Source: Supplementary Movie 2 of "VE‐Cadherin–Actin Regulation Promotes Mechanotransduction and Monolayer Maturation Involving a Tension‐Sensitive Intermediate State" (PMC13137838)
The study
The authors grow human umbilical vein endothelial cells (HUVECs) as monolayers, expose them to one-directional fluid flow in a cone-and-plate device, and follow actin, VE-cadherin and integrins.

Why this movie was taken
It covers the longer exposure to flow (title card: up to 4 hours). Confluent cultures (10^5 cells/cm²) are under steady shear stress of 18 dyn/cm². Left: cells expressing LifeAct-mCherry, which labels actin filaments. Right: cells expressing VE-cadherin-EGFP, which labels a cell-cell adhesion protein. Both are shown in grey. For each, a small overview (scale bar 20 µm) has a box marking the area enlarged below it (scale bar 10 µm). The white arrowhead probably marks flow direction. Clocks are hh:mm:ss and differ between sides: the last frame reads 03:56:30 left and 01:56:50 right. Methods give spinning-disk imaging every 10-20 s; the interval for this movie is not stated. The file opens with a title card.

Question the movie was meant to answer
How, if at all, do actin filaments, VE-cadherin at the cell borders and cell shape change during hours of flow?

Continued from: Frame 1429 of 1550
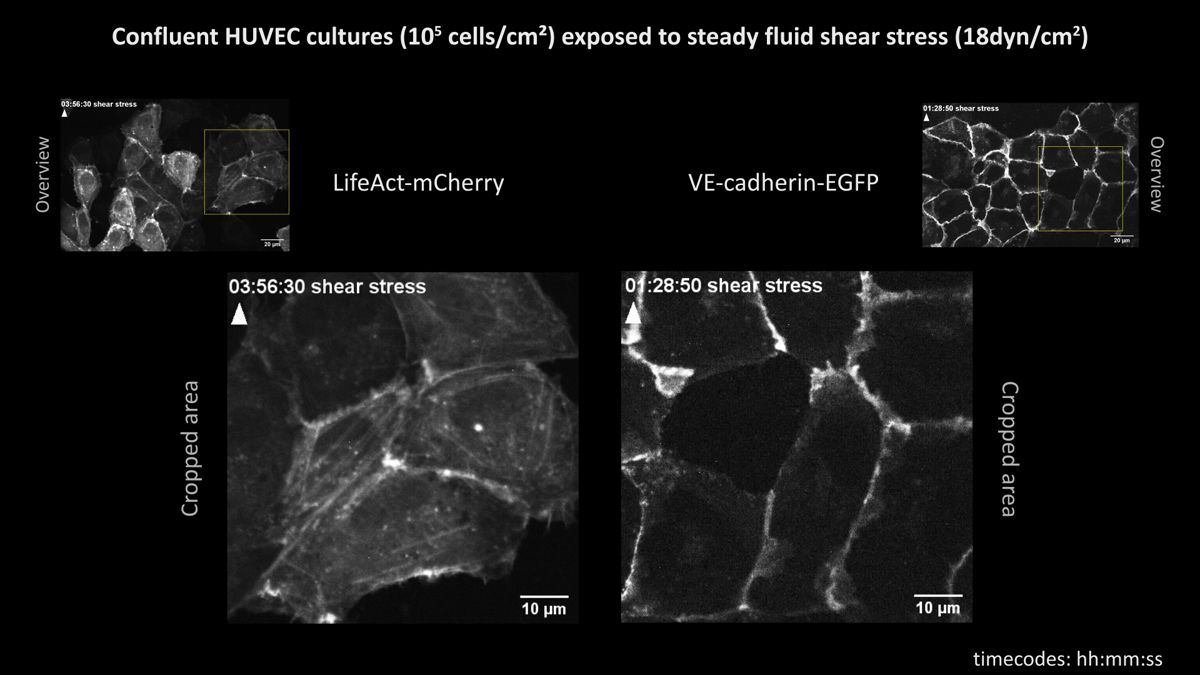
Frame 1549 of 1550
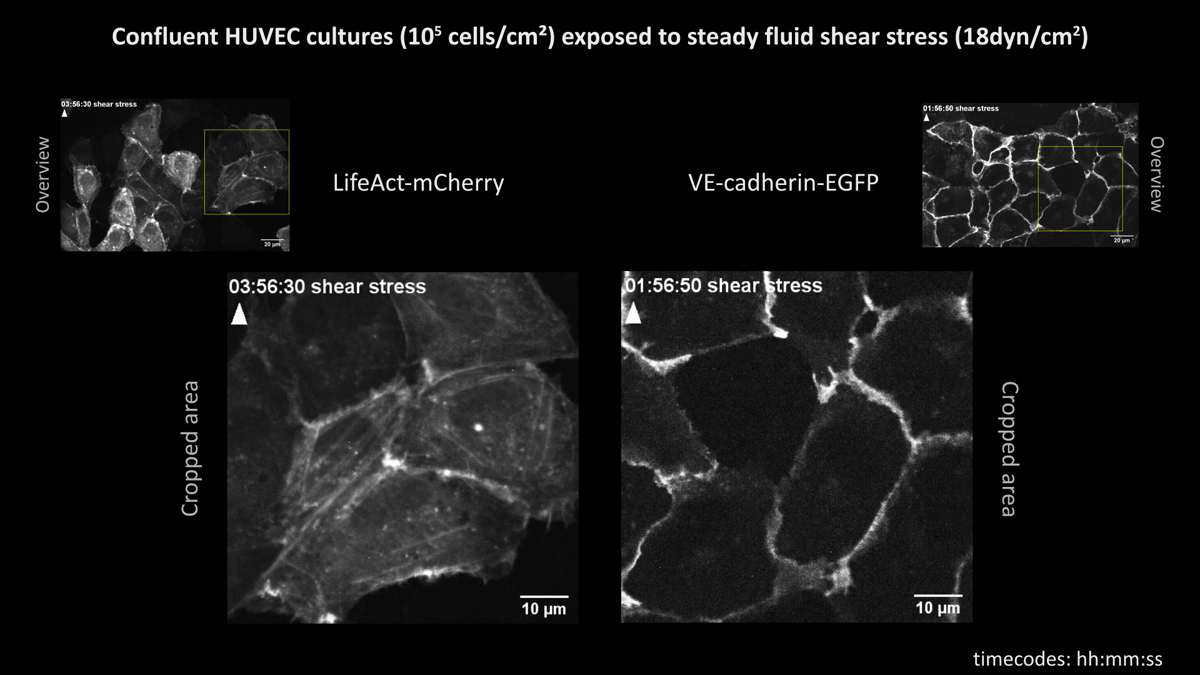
The endothelial cells remodel junctions strongly enough to undo a shape change: the narrow cell shortens from roughly 50 to 40 µm and widens, so the straightening in the last note was temporary. Between 01:29 and 01:34, the VE-cadherin patch on its lower left border spreads right across its base. The pocket this cuts off, between the patch and the cell's old lower border, then shrinks and is covered by patch at about 01:45. The patch narrows afterwards but does not become a thin line: at 01:57 it is still a band about 5 µm deep with fingers at one end. A neighbour's lamellipodium probably advanced there as the narrow cell's end retracted; membrane ownership is unclear.

The cell on the oval's left pushes a jagged margin about 9 µm into it and lengthens its lower junction. Such contact-like edges favour a low-expressing cell over a gap, without proving it. The upper junction ends move further apart, to about 12 µm, with faintly labelled membrane between them, while a ring about 5 µm wide opens in the border above, either a small gap or an overlap edge.

By 01:57 contacts largely persist, but the cells, about 20 across the wider field, share no common elongation. LifeAct remains stopped.

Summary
HUVECs hold the monolayer together through VE-cadherin bonds coupled to actin. Under flow, they renew these borders piece by piece while most contacts persist. In the LifeAct culture, the middle cell's border with its flanking cell tightened into a straight actin cable by 01:18, faded from then on, became diffuse by 02:17 and formed a cable again by about 02:48. Its border with the far cell condensed by 01:33, thinned by 02:01, broadened by 02:48 and became a bowed cable by 03:56. A few parallel fibres lay in the far cell from the start; more, probably stress fibres, appeared from about 01:25 and later multiplied in the flanking cell. Those two cells met above the middle cell by about 03:33. In the separate VE-cadherin culture (00:27–01:57), broad patches and linear borders interconverted. One cell narrowed and lengthened by 01:03, then became shorter and wider by 01:57. Actomyosin tension probably straightens borders, while branched actin drives lamellipodia that form new contacts; neither myosin, Arp2/3 nor force was measured.

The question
The movie answers this partly. Actin alternates between junctional cables and diffuse, ruffled bands (frames 425, 685, 745, 1093), and parallel fibres increase in some cells. VE-cadherin alternates between patches and lines as borders move (1245, 1429, 1549). Cell shapes change without common elongation: about 20 VE-cadherin cells show no preferred axis by 01:57, and the enlarged LifeAct cluster none by 03:56. In the wider LifeAct field, actin turns weakly toward the flow axis after about 02:30, but this involves few cells and a similar value came and went at 01:18.

This movie has no pre-flow state or static control. The authors' companion movie shows the same fields before flow: VE-cadherin borders were more fingered and became more linear within the first 24 minutes, so that change precedes this movie. Broad patches were already present before flow, so they are not unique to flow, and whether flow causes the later remodelling remains open. Actin and VE-cadherin cannot be matched within one cell, and VE-cadherin covers only about 90 minutes.

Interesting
First, the middle cell's two borders change oppositely at some times and together at others. One strengthens as the other weakens up to 01:18, both fade between about 01:33 and 02:17, and one re-forms a straight cable as the other broadens by 02:53. The cell might redistribute a contractile load, but the shared fading suggests that tension can also fall overall or move to stress fibres. The changes are clear, the link uncertain. Laser-cutting one cable while imaging myosin and actin at the other would test it.

Second, VE-cadherin patches appear on alternating sides of one border (01:09–01:22), and another spreads across the cell's base by 01:34. Neighbours may take turns extending lamellipodia; in zebrafish vessels, oscillating junction-based lamellipodia are proposed to let cells move over each other (PMC6119192). Condensation of a patch into a line is clear at the upper vertex (00:28–00:46), but the basal patch remains a broad band at 01:57, and patch ownership is unknown. Mosaic membrane labels with VE-cadherin, plus Arp2/3 inhibition, would test this.

Third, the upper VE-cadherin vertex splits, leaving its ends about 8 µm apart by 01:29 and 12 µm by 01:57, with the small upper cell facing the oval between them. Cells may be exchanging neighbours, which could help a monolayer reshape without losing its barrier. The oval is already present before flow in the companion movie and persists throughout, which favours a low-expressing cell, but confidence stays low because a gap is not excluded. A uniform membrane label with a permeability tracer, under flow and static conditions, would distinguish these.

